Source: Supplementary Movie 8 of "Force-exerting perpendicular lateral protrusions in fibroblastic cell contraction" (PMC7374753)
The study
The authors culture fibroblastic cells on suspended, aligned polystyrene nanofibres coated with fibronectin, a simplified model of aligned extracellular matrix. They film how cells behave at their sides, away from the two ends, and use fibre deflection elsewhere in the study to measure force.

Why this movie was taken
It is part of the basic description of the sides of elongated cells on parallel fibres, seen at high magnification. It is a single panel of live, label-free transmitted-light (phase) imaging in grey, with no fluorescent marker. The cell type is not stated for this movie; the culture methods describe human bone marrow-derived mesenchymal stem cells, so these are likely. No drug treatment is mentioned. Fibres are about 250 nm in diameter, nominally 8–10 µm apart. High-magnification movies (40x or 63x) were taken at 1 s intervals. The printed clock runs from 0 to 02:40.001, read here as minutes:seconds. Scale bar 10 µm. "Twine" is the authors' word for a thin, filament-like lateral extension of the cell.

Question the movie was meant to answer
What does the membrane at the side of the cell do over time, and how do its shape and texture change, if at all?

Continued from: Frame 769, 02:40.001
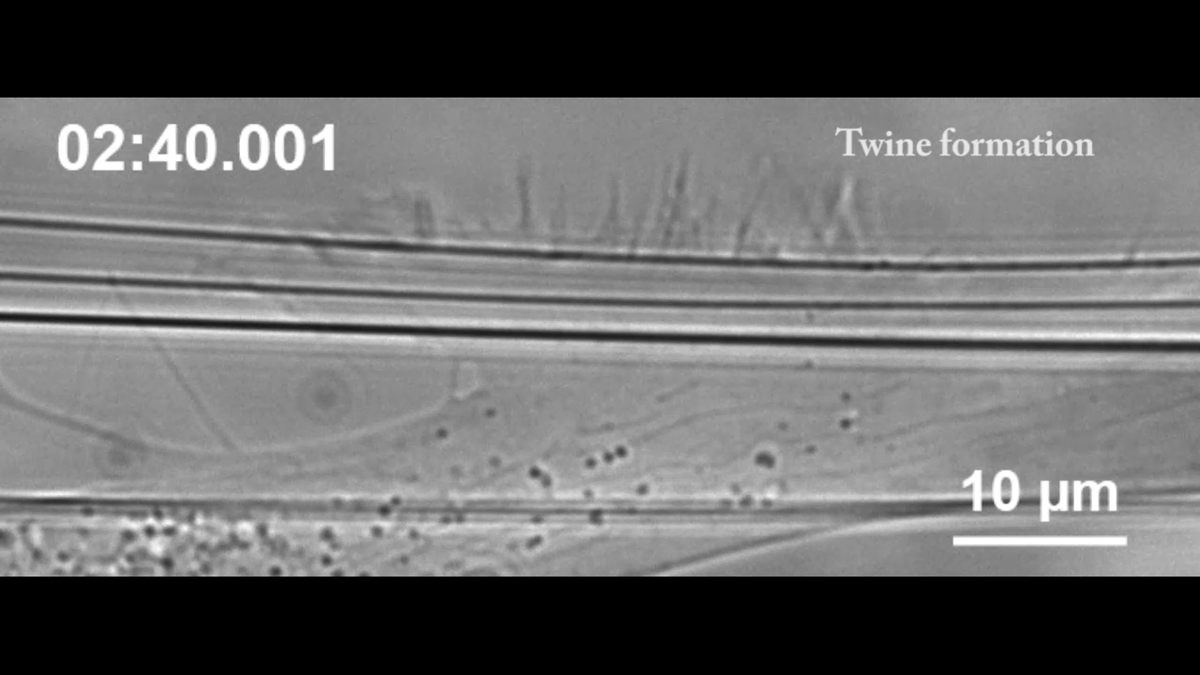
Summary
A fibroblastic cell, probably a mesenchymal stem cell, spans suspended fibres with a side that is part taut border, part ruffling membrane. Actomyosin tension and integrin anchorage probably shape the concave arc, which keeps its curve for 160 s but creeps inward over the gap by about 0.6 µm along most of its length; its rounded lip advances nearly 3 µm and flattens. Elsewhere, actin assembly probably pushes out membrane that folds back within seconds.

Ruffles near the lip rise and collapse from 5 s; one becomes a rod by about 34 s and is gone by 58 s. Folds travel inward across the upper fibres between 49 and 81 s, suggesting rearward flow. From about 61 s a veil spreads beyond the outermost fibre, broad and scalloped by 81 s. From about 105 s it gains many upright ribs. Between 134 and 160 s it partly withdraws, re-extends and crumples, leaving separate spikes. An oblique, kinked fold over the middle fibre at 108–121 s is lost by 153 s. Granules move throughout.

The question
The movie answers much of it. The side ruffles continually and changes texture: irregular folds (0 and 23 s) give way to a thin, scalloped veil (81 s), an arched sheet with upright ribs (121 s), then discrete spikes 4–6 µm long (160 s).

The ribs and spikes are the best candidates for twines. They multiply from roughly ten at 101 s to about fifteen by 112 s, just as the caption changes to twine formation at about 110 s, and the authors describe ruffles stratifying into denser structures they call twines. The caption points to no structure, and without an actin or membrane label, creases remain possible. No new filament is seen reaching and attaching to another fibre across open space.

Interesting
1. The ribs outlast the membrane between them (121 to 160 s). Bundled actin could form inside a ruffle and remain as a spike when the veil withdraws; linear ruffles elsewhere also combine columnar spikes with veils (PMC11507850). Moderately sure; test with live actin and membrane labels, plus Arp2/3 or formin inhibition.

2. The gap strands behave like tensed cables. A Y-shaped strand snaps straight between 35 and 36 s, then merges with its neighbour by 57 s, and the lower end of the clearest strand slides about 2 µm along the arc toward the lip (0 to 160 s) while staying straight. Moderately sure; test by cutting a strand with a laser to look for recoil, and by tracking its foot with labelled actin and adhesions.

3. The gap slowly closes. The fibre below the arc moves about 0.7 µm toward the thick fibre at the end away from the lip, while the thick fibre there barely moves, so whole-field drift cannot explain it; contraction across the sheet could. The lip advances farther than this, so its edge must also move itself, by contraction of the concave edge, as in epithelial colonies (PMC10482382), or by actin-driven spreading. Moderately sure of the movements, less of the causes; test with myosin inhibition and labelled actin.

